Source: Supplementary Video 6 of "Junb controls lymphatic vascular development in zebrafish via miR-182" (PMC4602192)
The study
The authors inject morpholinos or CRISPR guide RNAs into zebrafish embryos to reduce the transcription factor Junb (two genes, junba and junbb) or the microRNA miR-182, and examine the vessels of the trunk.

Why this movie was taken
It belongs to a set of live recordings used to check heart and circulation in the injected embryos. It shows the trunk region of one representative embryo at 72 hours post fertilization, injected with two translation-blocking morpholinos, junba-MO1 + junbb-MO1 (2 ng each in the related figure). A separate movie shows a standard-morpholino control. The related figure uses the Tg(fli1:EGFP)y1 line, but this single-panel movie appears to be plain transmitted light with no fluorescent marker. Related figure images are lateral views, dorsal up, anterior left; the orientation here is not stated. The printed clock runs from 00:00:00 to 00:00:05, apparently about 5 s. No scale is given.

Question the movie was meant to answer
What is the state of blood flow in the trunk of an embryo injected with both junb morpholinos?

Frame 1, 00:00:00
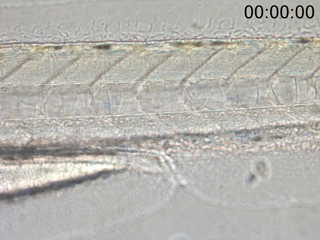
The trunk of this 72-hour embryo is a closed circulatory loop built around the notochord. The heart, out of view, normally drives red cells tailward through the dorsal aorta just beneath the notochord. Some blood rises through intersegmental vessels between the muscle blocks to the dorsal longitudinal vessels, and blood returns headward through the caudal and posterior cardinal veins. The yolk extension tapers toward the cloaca, where the gut tube crosses the fin fold, so the head lies to the left and the tail to the right.

Junb is an AP-1 transcription factor, and in mice its loss disrupts vascular development. Here both fish genes are targeted with translation-blocking morpholinos. The test is whether the trunk still carries blood, because a failing circulation could itself disturb vessels and confuse any vascular phenotype.

The trunk tissues look well formed: large vacuolated cells fill the notochord, regular oblique boundaries separate the somites, and pigment cells line the back. Refractile, granular material lies in the aortic and venous territory below the notochord, probably including packed red cells, with no obvious large pool of blood outside the vessels. Without a label, vessel walls are hard to trace, and one still frame cannot distinguish flowing from stalled blood; displacement of those cells will decide.

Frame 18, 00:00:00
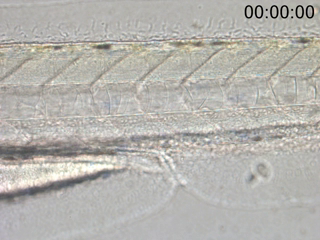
Blood is circulating through the whole trunk network of this embryo, and the aortic flow is pulsatile. Just beneath the notochord, red cells of the dorsal aorta alternate between separate grains and smooth lengthwise streaks, as expected when a fast systolic push gives way to slowing between beats. Two such cycles fit within these first 0.7 s, so the heart is beating nearly three times per second. While the aortic cells are slow enough to follow, each shift carries them tailward.

In the ventral, probably caudal venous, band, the grains move headward at roughly two somite lengths per second without strong streaking, as expected where the capillary beds have damped the pulse. Faint single red cells also rise from the aorta in some intersegmental vessels, descend in at least one other, and run along the dorsal longitudinal vessels. Both limbs of the intersegmental circuit are therefore open.

Notochord, somite boundaries and pigment cells stay put, so drift of the embryo does not explain this. Stasis after junb knockdown is excluded in this embryo.

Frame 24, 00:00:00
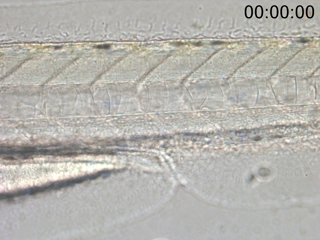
The heart pushes another pulse through the dorsal aorta. At the start of the interval the red cells just beneath the notochord are separate, sharp grains. They then smear into lengthwise streaks, and by now a softer grain is returning because the cells are slowing toward diastole while still moving tailward. This further cycle falls within the clock's first second, keeping the heart rate near three beats per second.

In the ventral, probably venous, band, the cells stay granular throughout while their pattern shifts steadily headward. That is steadier, slower return flow, and it argues against the aortic blur being a loss of focus across the whole trunk. Single red cells rise in one intersegmental vessel and descend in others, so the segmental branches carry blood both away from the aorta and back toward the vein.

The small rounded body over the ventral fin fold turns in place, outside any recognisable vessel. It is probably a protist on or near the embryo rather than leaked blood.

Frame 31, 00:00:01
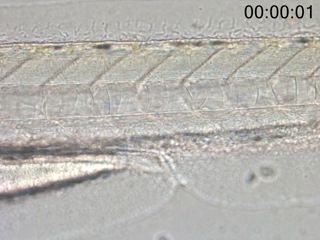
The heart delivers another pulse to the dorsal aorta, and this interval catches its onset. Red cells beneath the notochord are granular at first and become sharpest just as the clock turns to one second, when late-diastolic flow has slowed without stopping or reversing. They then smear abruptly into lengthwise streaks and are only beginning to break up now. Such a fast rise suggests that ventricular ejection reaches the trunk as a distinct pressure wave, so the heart is contracting forcefully enough to move the whole aortic column.

In the ventral, probably venous, band, the grains keep moving headward without streaking, while the pigment cells beside them stay fixed. Blood is therefore returning through the vein while aortic speed swings. Red cells also complete the side loops: one climbs an arterial intersegmental vessel to the dorsal longitudinal vessel while others descend neighbouring segments. The knockdown has thus not broken the circuit here, although normal flow speed cannot be claimed from this embryo alone.

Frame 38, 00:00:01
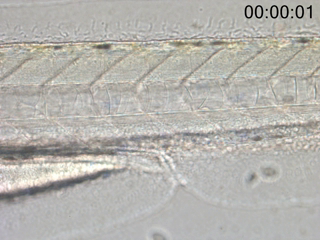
The dorsal aorta passes through the end of one beat and into the next. The red cells beneath the notochord come out of the previous systolic streaking, become crisp separate grains in mid-interval as the column slows, then blur and draw out into lengthwise streaks by the current frame. The slowing cells still advance tailward, so each beat carries the column onward. Pumping appears rhythmic and continues to reach the tail.

The ventral, probably caudal venous, band keeps carrying grains headward. Red cells climb at least two intersegmental vessels and descend another, and a file of cells moves along the dorsal longitudinal vessel, so blood is crossing from the arterial to the venous side above the spinal cord as well.

Between aorta and vein, however, a cluster of rounded refractile cells beside the pigment cells holds its arrangement. These cells are probably resident tissue, perhaps the caudal haematopoietic niche that normally lies there, so not all the granular material is blood, and this stationary part should not be read as stalled flow.

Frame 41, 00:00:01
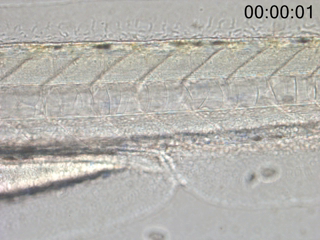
The dorsal aorta is passing from systole toward diastole, so the red-cell column that the last ejection drove tailward is now slowing. Beneath the notochord, the cells are still drawn into lengthwise streaks at first, begin to break up into grains, and by the current frame are separate, rounded bodies along most of the visible aorta. The column stays filled as it slows, with no obvious gap that would suggest sparse blood or a local blockage.

Muscle and notochord texture stays equally sharp while the grains appear, so the change is real slowing of the blood rather than a gain in focus.

The ventral, probably venous, grains keep moving headward, while the refractile cluster beside the pigment cells stays put. In the same tenth of a second red cells climb two arterial intersegmental vessels, so the segmental branches keep flowing as aortic speed falls.

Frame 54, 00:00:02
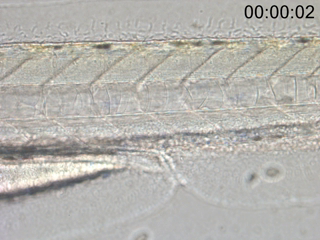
The heart delivers one complete pulse to the dorsal aorta and begins another. Red cells beneath the notochord stay separate and rounded through a slow phase, smear briefly into lengthwise streaks, settle back into grains, then streak again by the current frame. The two accelerations are roughly a third of a second apart, supporting a rate near three beats per second, and the slow phase appears longer than the fast one, as expected when short ejections alternate with diastolic filling.

The oblique muscle-block boundaries crossing the aorta stay sharp while the blood behind them smears, so the streaking is mainly cell motion.

Ventral, probably venous, grains continue headward. In the segmental branches, red cells climb arterial intersegmental vessels to the dorsal longitudinal vessel, while others pass down a venous one toward the vein. Rhythmic perfusion of the main trunk vessels and of their segmental side branches thus persists after junb knockdown.

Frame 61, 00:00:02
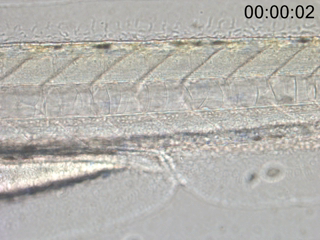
The dorsal aorta is passing from systole into diastole, so the red cells driven tailward by the last ejection are slowing. Directly beneath the notochord the cells stay drawn into lengthwise streaks for about the first half of the interval, then break into short grains, and by now form a nearly continuous row of separate, rounded bodies. The change is gradual and appears along most of the visible aorta, as expected when the whole column loses momentum after ejection. Its continuity again argues against a local blockage or a severe shortage of red cells.

In the ventral, probably caudal venous, band, rounded grains become clearer while the aorta is still streaked. Return flow, headward throughout, may therefore keep a weak, delayed pulse, but within this one beat the difference is close to the frame-to-frame flicker. The refractile cells between the vessels hold their arrangement. A red cell climbs an arterial intersegmental vessel while others move down a venous one.

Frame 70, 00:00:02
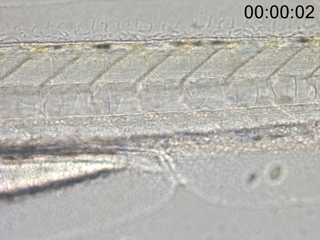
The dorsal aorta runs through one full cardiac cycle, from one slow phase to the next. Its red cells start as separate, rounded bodies beneath the notochord, stretch quickly into lengthwise streaks as ejection reaches the trunk, then shorten back into grains that are distinct again by now. The cycle takes roughly a third of a second, which supports the estimate near three beats per second.

The two slow phases look alike in density, so the aorta stays filled from beat to beat. Cells slow enough to follow shift tailward at both, by about a tenth of a somite length per image, so each beat carries the column onward and there is no sign of sloshing back.

In the ventral, probably venous, band, grains keep moving headward without streaking as strong as the aorta's; a venous pulse is not clearly visible in this beat. Red cells rise in two intersegmental vessels and descend in a third, so the segmental loops remain open.

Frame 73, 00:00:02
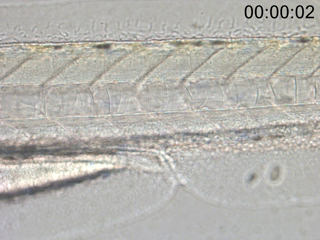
The heart has begun another ejection, and the dorsal aorta passes from diastole back into systole. Its red cells start as separate, rounded bodies beneath the notochord, lose their outlines over the interval, and by now are drawn into lengthwise streaks along most of the visible aorta. The whole change takes roughly a tenth of a second, so the blood column picks up speed within a fraction of each beat, probably as the ventricular pressure pulse arrives. The stretches toward head and tail smooth too nearly together to show the pulse travelling, but the cells themselves move tailward just before they blur.

The oblique muscle-block boundaries crossing the aorta remain sharp, so the blood itself is moving. The ventral, probably venous, band stays granular, and the refractile cells between the vessels hold their places. Even in this short interval red cells advance up two intersegmental vessels and down another. Rhythmic perfusion of trunk and segmental branches therefore continues after junb knockdown.

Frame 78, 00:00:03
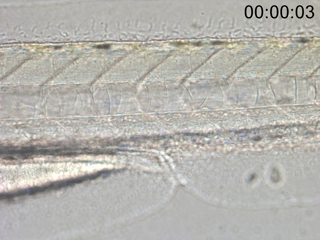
The dorsal aorta is leaving systole and slowing into diastole, while the vein below it appears to speed up. Aortic red cells are drawn into streaks through the first half of the interval, then break into short grains beneath the notochord and remain separate now. The ventral, probably caudal venous, band does the reverse: its grains are rounded while the aorta is streaked, then lose their outlines and draw out lengthwise as the aortic cells become distinct.

Blur from focus or compression should affect both vessels alike, so these opposite changes favour a real difference in flow timing and a weak, delayed venous pulse. The arterial pulse probably reaches the vein late through the tail's connections, although rhythmic filling of the atrium could also draw venous blood headward. Either would mean that the circuit remains open after junb knockdown. The refractile cells between the vessels stay put. In the segmental branches, one red cell climbs an arterial intersegmental vessel while another descends a venous one.

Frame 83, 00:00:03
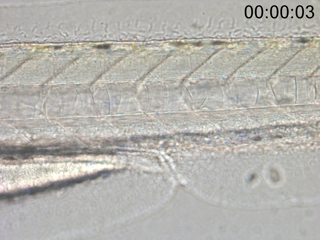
The heart ejects again, and the dorsal aorta passes from diastole into systole. Aortic red cells remain separate, rounded bodies through the first half of the interval, then lose their outlines within about one frame and stay drawn into lengthwise streaks now. That rapid rise after a longer slow phase again fits a short ventricular push reaching a filled vessel.

The ventral, probably caudal venous, band changes the opposite way: its grains are soft and elongated while the aortic cells are distinct, then rounder once the aorta streaks. This second, opposite phase relation strengthens the case for a venous pulse out of step with the arterial one, although the venous change is small and cannot separate delayed arterial pressure from atrial suction.

Streaking is strongest just beneath the notochord, while a more ventral strip stays granular; that strip holds still from frame to frame and is probably overlying tissue. Red cells finish climbing one intersegmental vessel and continue down another, so main-trunk and segmental circulation both continue after junb knockdown.

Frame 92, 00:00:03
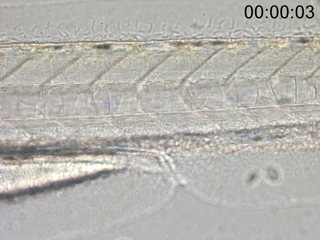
The dorsal aorta completes one beat, from one systole to the next. Its red cells begin as lengthwise streaks beneath the notochord, break into short grains as the column slows, and stand out as separate, rounded bodies through mid-interval. They then smear again and are fully streaked now. The cycle again lasts about a third of a second, so the rhythm is holding near three beats per second with no missed beat.

The ventral, probably caudal venous, band is softest while the aorta is slowing. Its grains then become rounder while aortic cells are still distinct, and they stay round as the next ejection begins. The venous pulse therefore lags the arterial one by something short of half a beat. A lag fits pressure arriving late through the tail's connections but does not exclude atrial suction, and the venous change remains small.

The refractile cells between the vessels stay fixed. A new red cell enters the foot of an intersegmental vessel from the aorta and climbs, while others descend neighbouring segments. Rhythmic trunk and segmental circulation continues after junb knockdown.

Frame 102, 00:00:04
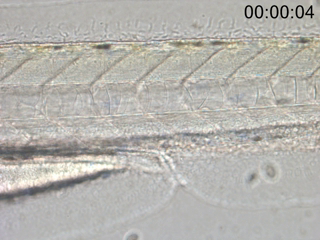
The dorsal aorta goes through another beat, from systole through a slow phase and back into systole. Its red cells are still drawn into lengthwise streaks at first, break into grains, and become rounded bodies beneath the notochord near mid-interval. They then smear quickly, remaining streaked now. As the cells slow they keep advancing tailward.

In the ventral, probably caudal venous, band, grains are elongated while the aorta slows, then rounder as the aortic cells smear again. This repeats the small lag behind the arterial pulse, though its cause is still open. Red cells rise in one intersegmental vessel and descend in two others, so the segmental loops stay perfused.

A second rounded body enters and moves through the water below the fin fold, well outside the embryo, and a larger blurred one drifts across notochord and aorta without respecting any vessel. Their resemblance to the one over the fin supports free-living protists in the water rather than leaked blood. Rhythmic flow persists after junb knockdown.

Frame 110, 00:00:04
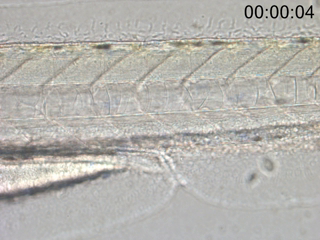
The dorsal aorta completes another beat, from one systole to the next, so the heart is still driving the trunk circuit after four seconds without a visible missed beat. The red cells are streaked beneath the notochord at first, resolve into separate grains, stay short and distinct through mid-interval, then smear back into lengthwise streaks that persist now. The return to streaks happens between one image and the next, whereas the cells take several images to slow, the asymmetry expected of a brief ejection followed by run-off through the branches.

The ventral, probably caudal venous, band keeps carrying grains headward, but its changes in shape are too small this time to add support for the lag. Red cells climb one intersegmental vessel and descend two others. The refractile cells between the vessels remain fixed.

The second rounded body has left the view below the fin fold, consistent with a free swimmer rather than leaked blood. Main-trunk and segmental perfusion thus persist after junb knockdown.

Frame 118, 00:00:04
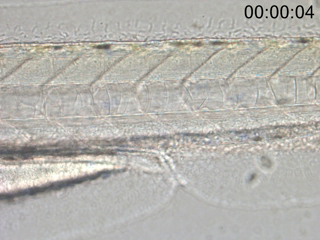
The heart drives another complete beat through the dorsal aorta. The red cells start as lengthwise streaks, separate into grains, and stand out as rounded bodies beneath the notochord soon after mid-interval. They then smear within a frame or two and are streaked again now. The period stays near a third of a second, so rhythmic ejection is sustained late in the recording.

Toward the tail, a small haemoglobin-tinted patch, probably one or a few red cells, enters among the refractile cells between the vessels and moves headward by most of a somite length in a third of a second. Blood is therefore probably draining through channels of the caudal venous plexus as well as through the main vein, so this region is not entirely stationary.

The ventral venous band keeps moving headward, but its timing against the aorta is not clear here. Red cells rise in one intersegmental vessel and descend in two others, and the main-trunk and segmental circulation persists after junb knockdown.

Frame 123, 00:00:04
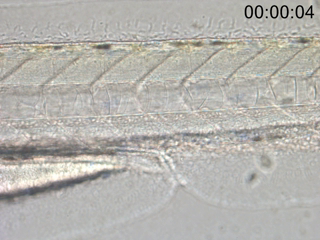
The dorsal aorta passes from systole into diastole, so the red-cell column pushed by the last ejection is losing speed. Aortic cells are still drawn into lengthwise streaks at first, begin to break into short grains about midway, and now form separate, rounded bodies beneath the notochord along most of the visible vessel. Muscle and notochord texture barely changes, so a general gain in sharpness does not explain the clearer cells.

In the ventral, probably caudal venous, band, grains are rounded while the aorta streaks, then soften as the aortic cells become distinct. This modestly renews support for a venous pulse lagging the arterial one, although its cause remains open.

The tinted patch among the refractile cells fades slightly but keeps travelling, shifting headward by about half a somite length and ventrally toward the main vein. That fits red cells draining through the caudal venous plexus. In the segments, red cells climb one intersegmental vessel and descend two others. Rhythmic flow continues after junb knockdown.

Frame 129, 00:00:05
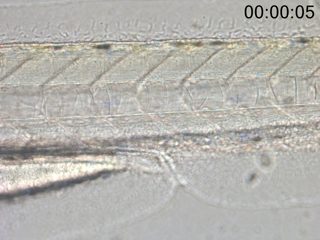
The heart ejects once more, taking the dorsal aorta from diastole into systole as the recording reaches five seconds. Aortic red cells begin as separate, rounded bodies beneath the notochord, lose their outlines within about two frames, and remain drawn into lengthwise streaks now. Notochord cell boundaries stay crisp meanwhile, so the blood is accelerating rather than the tissue going out of focus.

In the ventral, probably caudal venous, band, grains are soft while the aortic cells are distinct and become somewhat rounder as the aorta streaks. This again fits a small, lagging venous pulse, cause unknown. The tinted patch leaves the refractile cells and reaches the venous band, still moving headward, as expected of red cells joining the main vein from the plexus.

Red cells still pass down venous intersegmental vessels and up arterial ones. In this embryo, injection against both junb genes therefore leaves a rhythmically perfused aorta, open segmental loops and a working venous return. Circulatory arrest is thus an unlikely cause of any trunk vessel defect here, though normal speed cannot be judged from one embryo.

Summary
The heart, out of view, pumps red cells tailward through the dorsal aorta beneath the notochord, and blood returns headward through the caudal vein. In this junba/junbb double-morpholino embryo, the aorta pulsed from 00:00:00 to 00:00:05. Its red cells alternated between separate, rounded bodies when slow and lengthwise streaks when fast, every 0.35 s. That is about 170 beats per minute, close to the 171 reported for wild-type embryos at 72 hours (PMC13262856), with no missed beat. Each acceleration took about one or two images and each slowing longer. Where cells could be followed they always advanced tailward, at about one somite length per second late in diastole and probably several during ejection. Notochord and muscle-block boundaries stayed in place.

The ventral, probably caudal venous, band carried grains headward at about 2.4 somite lengths per second, with a small pulse lagging the aortic one. Faint single red cells rose through at least three intersegmental vessels, descended through at least three others, and ran along the dorsal longitudinal vessels, so arterial and venous segmental branches were both perfused. A refractile cell cluster between aorta and vein stayed largely fixed and is probably resident tissue. I saw no obvious pooled blood outside vessels.

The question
The movie answers the question for this embryo: blood circulates through the main artery, the segmental vessels, the dorsal vessels and the vein, in the expected directions. In the frames shown, aortic cells are separate at 00:00:00 and streaked at 00:00:05, with about fourteen beats between. Circulatory arrest is therefore an unlikely explanation for a trunk vessel defect here at 72 hours, though earlier flow was not seen. The separate standard-morpholino control shows the same pattern: pulsatile tailward aortic flow (about 154 beats per minute), headward venous flow and perfused intersegmental vessels. Venous grains moved somewhat faster in that control, but with one embryo each and no scale this cannot be called an effect of junb. Red-cell number, absolute speed and the efficiency of knockdown are not shown; more embryos and calibrated tracking are needed.

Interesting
1. The vein pulses after the aorta. Over all beats its headward speed varies by about 8 per cent either way, slowest during aortic ejection and fastest as the aorta slows, and the control does the same. Arterial pressure could pass late through the tail's connections, or atrial filling could draw blood headward. I am fairly confident of the pulse, not of its cause. High-speed imaging of gata1:DsRed red cells, with the heart recorded simultaneously, would test this.

2. The refractile cells between the vessels mostly hold their places, but from 00:00:04 a haemoglobin-tinted patch crosses them headward by about one and a half somite lengths in 0.8 s and joins the venous band. In other work the caudal haematopoietic niche is a venous plexus lined by stromal cells (PMC9977867), which fits fixed cells beside flowing channels. The patch is probably red cells, though an out-of-focus body in the water is not excluded. Stromal and blood stem cell markers, such as cd41:GFP, would allow comparison with controls.

3. Rising and descending intersegmental vessels are about equally common among the six I could read. Trunk intersegmental arteries and veins are normally balanced about 50:50, and slowing the heart shifts that balance (PMC6737902), so preserved flow here would be expected to support it. Confidence is low, since six vessels cannot test a ratio and left and right sides overlap. Counting both sides in many fli1:EGFP embryos with labelled red cells would decide whether junb matters.

A rounded dark patch over the tailward notochord is faintly present from the first frame, becomes compact within a second, and wanders ventrally, headward and partly back. Like the larger blurred body that drifts across muscle, notochord and aorta, it follows no vessel and is probably an out-of-focus protist.

